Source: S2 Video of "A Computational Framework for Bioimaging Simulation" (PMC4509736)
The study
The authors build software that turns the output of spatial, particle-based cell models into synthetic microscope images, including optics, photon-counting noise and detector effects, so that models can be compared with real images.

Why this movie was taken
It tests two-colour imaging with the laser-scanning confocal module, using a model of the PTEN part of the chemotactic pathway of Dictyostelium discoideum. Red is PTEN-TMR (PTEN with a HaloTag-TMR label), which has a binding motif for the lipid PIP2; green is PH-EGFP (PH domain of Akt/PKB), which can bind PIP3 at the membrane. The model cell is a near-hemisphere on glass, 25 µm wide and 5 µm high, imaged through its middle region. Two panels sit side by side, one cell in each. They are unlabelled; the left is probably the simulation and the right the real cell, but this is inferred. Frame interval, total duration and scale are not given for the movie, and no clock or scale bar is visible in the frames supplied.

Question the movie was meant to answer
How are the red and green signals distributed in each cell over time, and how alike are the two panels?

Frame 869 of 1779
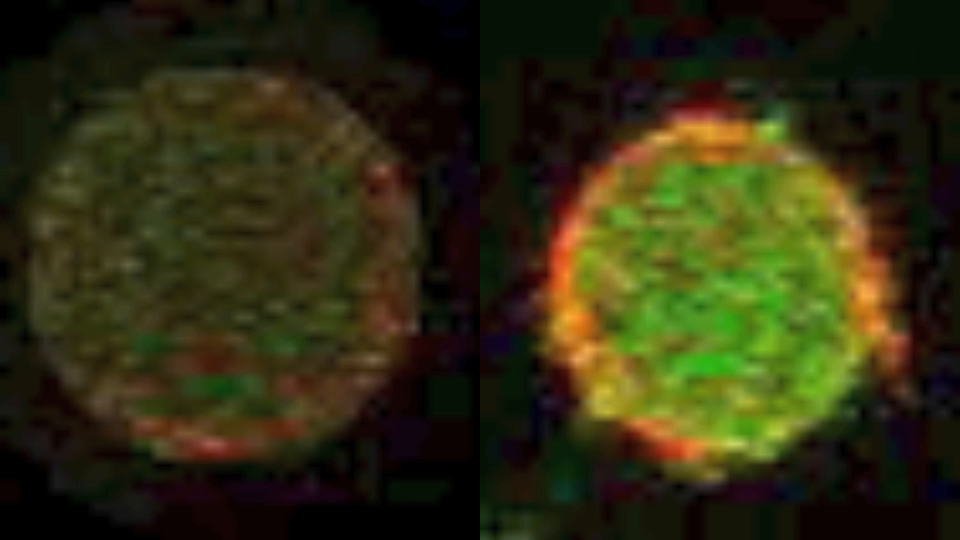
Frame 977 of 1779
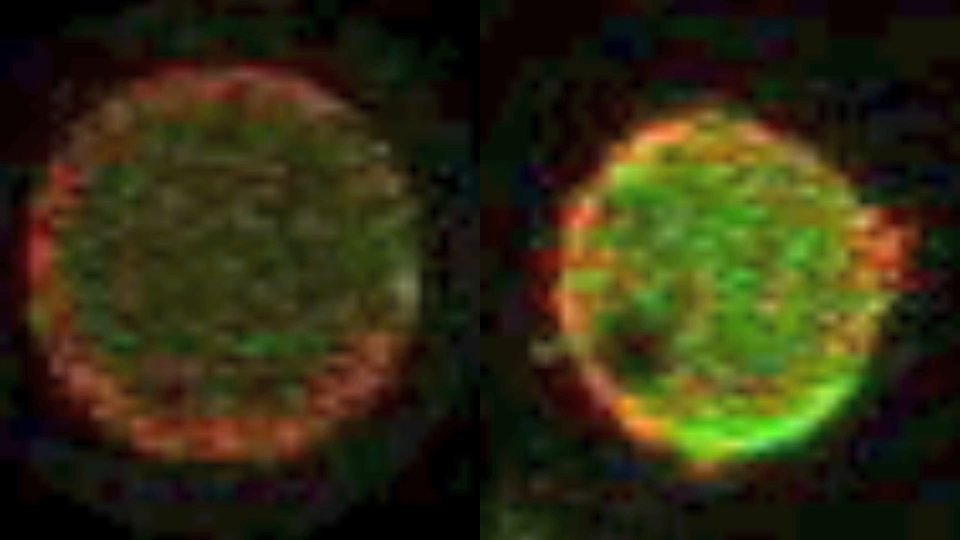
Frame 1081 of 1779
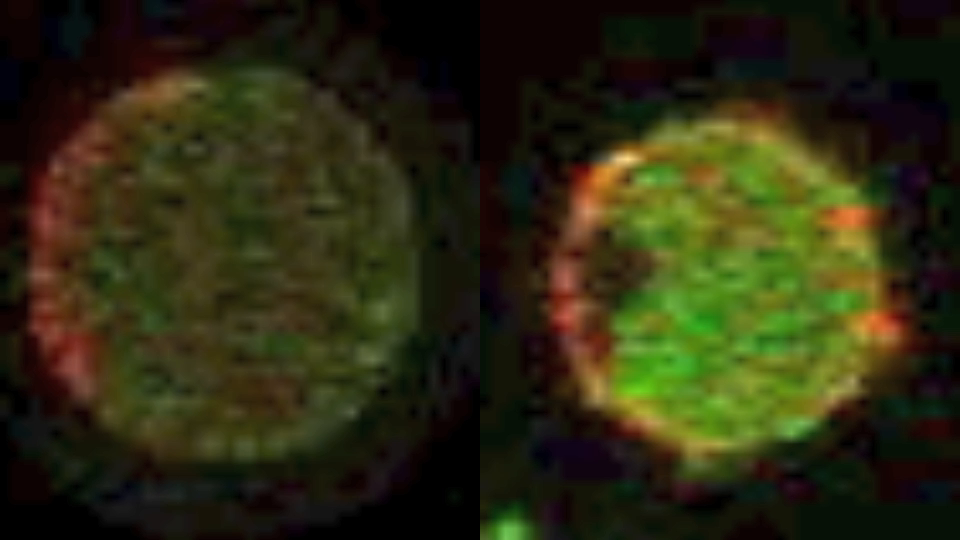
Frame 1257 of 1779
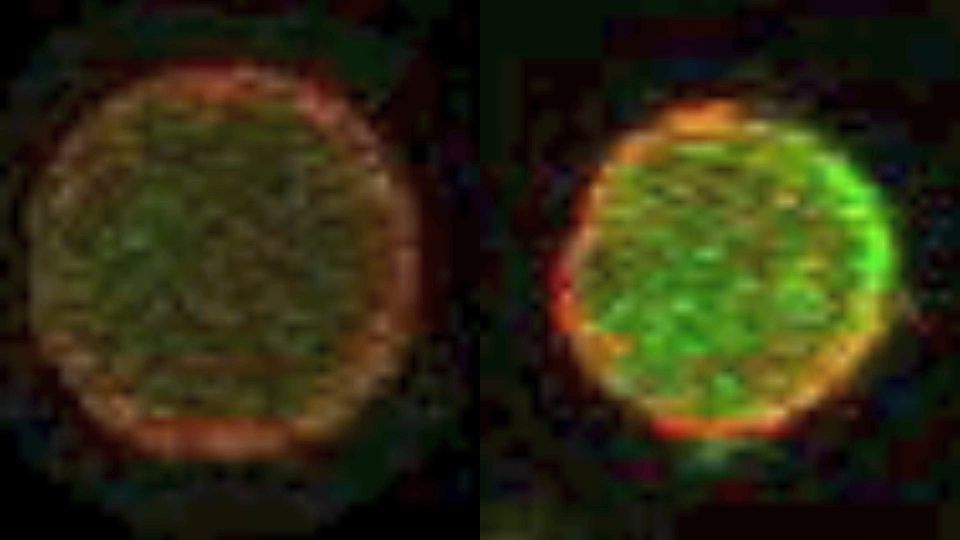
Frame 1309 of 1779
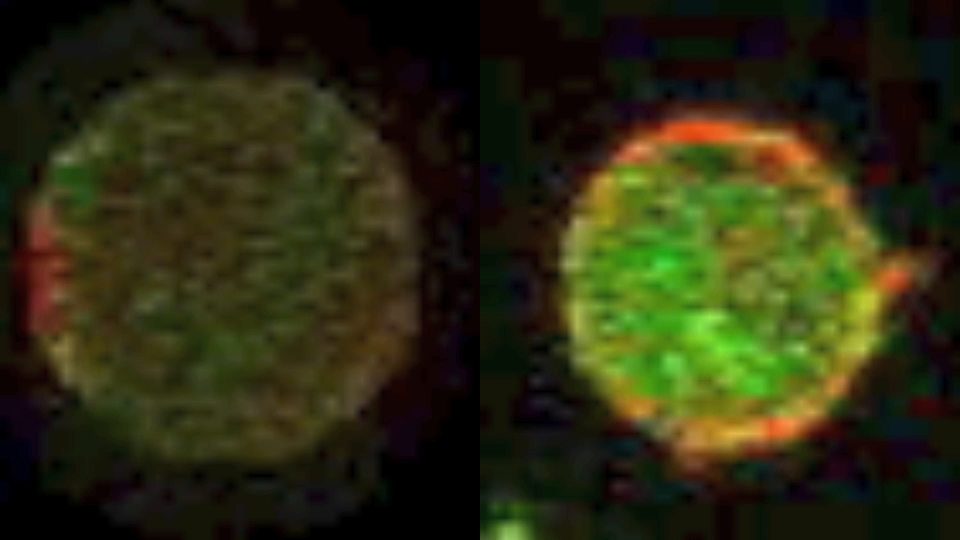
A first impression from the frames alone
The dark void sits mostly under PTEN-rich membrane, away from the PIP3 domain, and relocates around the cell. Seen: the void excludes both reporters. When a PH-EGFP arc is present it usually lies on the other side: void left or lower left with the arc on the right (762), lower right or base (812, 965 to 1066) or right (1218). It lies under PTEN-rich top rim at 1309 to 1371 and 1624, and on the side away from the left arc at 1757. Its visible positions pass from lower left (1015) to upper left (1117), top (1320) and upper right (1472), with gaps. The earlier notes follow its filling and discharge but do not relate it to lipid state. Counter-example: near 497 a void lay close to an upper-right rim carrying PH-EGFP. Inference: a contractile vacuole may dock preferentially at rear-like membrane, or a large vacuole may locally discourage PIP3.

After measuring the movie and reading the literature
Dark vacuole usually lies under PTEN-rich membrane
In one amoeba, a dark bubble that fills and empties (probably the water-expelling vacuole) lay beside membrane that was rich in the 'rear' protein PTEN and poor in the PIP3 reporter in 11 of 14 appearances, but tests of whether the membrane decides where it forms came out negative, and a rear bias of this organelle is already described.

Against a causal reading first. The membrane where a void is about to appear is not reliably PTEN-rich or PIP3-poor. Opposition between PH arcs and void is no stronger than with time-shifted void tracks. Rotating the whole void track as one unit gives 0.067 for green and 0.100 for red. There is one cell, no vacuole marker and no usable second movie.

What is seen: the real cell contains a dark interior void that excludes both reporters, grows, and disappears abruptly, several times. This resembles a Dictyostelium contractile vacuole; that identity is inferred. The simulated cell has no such void. The void sits at the left, then top, then upper right, with one step back towards the left.

The first reader's association holds. With episodes defined by rule, the rim beside the void was both PH-low and PTEN-high in 11 of 14, including all five large cycles. The three exceptions are 478-499, 1678-1684 and 1711-1774. Of seven PH arcs that overlapped a void, six lay 98-154 degrees away and one 21 degrees. The association survives removal of the cell's average rim pattern when episodes are time-shifted or rotated independently, but these episodes are not truly independent, and the red effect weakens with outer-flank sampling and with a strict void threshold.

Artefacts: the channels are offset by 0.15 native pixel, and correcting this changes little. Removing cytosolic fluorescence beside the rim lowers apparent green by up to 14%, but lowers red too; the real rim over large voids is brighter in red, up to 1.23 times the rest. The PTEN enrichment is therefore not made by the hole, while part of the PH deficit may be.

Cause is untested. The left membrane was PTEN-high before the large cycles began, so a lasting cell asymmetry and a vacuole re-forming near its old site remain a strong rival. After five large discharges, the PTEN-rich state was lost in two, kept with a slight shift in one, and unchanged in two. That settles neither direction.

The source paper does not discuss the void, although the last two panels of Fig 7D show it. The nearest known work, a 2022 review, says contractile vacuoles gather at the cell rear, even without an actin cytoskeleton, and links this to PI(4,5)P2. What remains new is a single-cell association with spontaneous PTEN and PIP3 domains. Many marked cells, asking whether the vacuole refills where a domain has moved, would decide it.

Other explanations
1. Two persistent asymmetries that happen to coincide, with a vacuole re-forming near its old site (about 0.4). For: the left rim was already PTEN-high (1.07-1.11) and PH-low (0.85-0.96) before frame 750; the chronic green pattern alone gives rank 0.31 at the void; negative tests listed above. Against: green and red deviations remain after division by the chronic pattern and against time shifts; the void later moves to the top. Episodes are autocorrelated, so p values are optimistic.
2. Optical loss of cytosolic signal beside the rim (about 0.1 as whole cause; probably part of the green deficit). For: pasted voids lower rim green by 0-14%, and measured green over large voids is 0.70-0.76. Outer-flank sampling weakens red to 0.60, p 0.11. Against: pasted voids lower red too, while real red rises; outer-flank green remains low (0.37, p 0.021).
3. Red/green misregistration (0.15 native pixel): corrected, result stays.
4. The filled vacuole suppresses PIP3 or recruits PTEN (about 0.05). After 5 large discharges the site turned PH-high/PTEN-low in 2 (1412, 1655), moved slightly that way but stayed PTEN-rich in 1 (811), and stayed unchanged in 2 (1130, 1255); in those two outer-flank green fell further (0.84->0.75, 0.81->0.66). Mixed, so not supported; passing waves could give either.

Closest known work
PMC9344532 (2022 review), passages opened: nearest. CV localises to the rear, CVs gather on the low side of a gradient even without an actin cytoskeleton, likened to reciprocal PI3K/PTEN movement, and linked to PI(4,5)P2. Same: organelle and rear-like membrane. Left as new: one round cell in which spontaneous PTEN and PIP3 domains and the void are recorded together over repeated cycles; association only. Its cited primary study (Fadil et al. 2022) was not found in search and not opened.
PMC8855053, passages opened: in latrunculin-treated Dictyostelium in a gradient, PIP3 and PTEN take opposite sides; no vacuole result in the passages returned.
PMC11079865, passages opened: PIP3 waves pinned or guided by membrane curvature in actin-inhibited Dictyostelium; no vacuole passage.
PMC3199247, searched for vacuole, no match.
PMC6203803, abstract opening seen only: PTEN/PIP3 mutual inhibition, so facing one implies avoiding the other.

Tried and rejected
Repeated or looped frames: none found. Bleaching: red mean falls from about 66 to 49, so each frame was normalised. Channel shift corrected. Hand-picked episodes replaced by rule-defined ones at three thresholds. Pasted-void control. Outer-flank sampling: green holds, red not significant. Simulated panel: no void. Time in seconds not inferred, because movie frames could not be matched to the 5 s acquisition. Void area and centre radius are truncated by the 32 px rim exclusion and not reported as true sizes. Vacuole marker, fluid-phase dye and more cells: cannot be run.

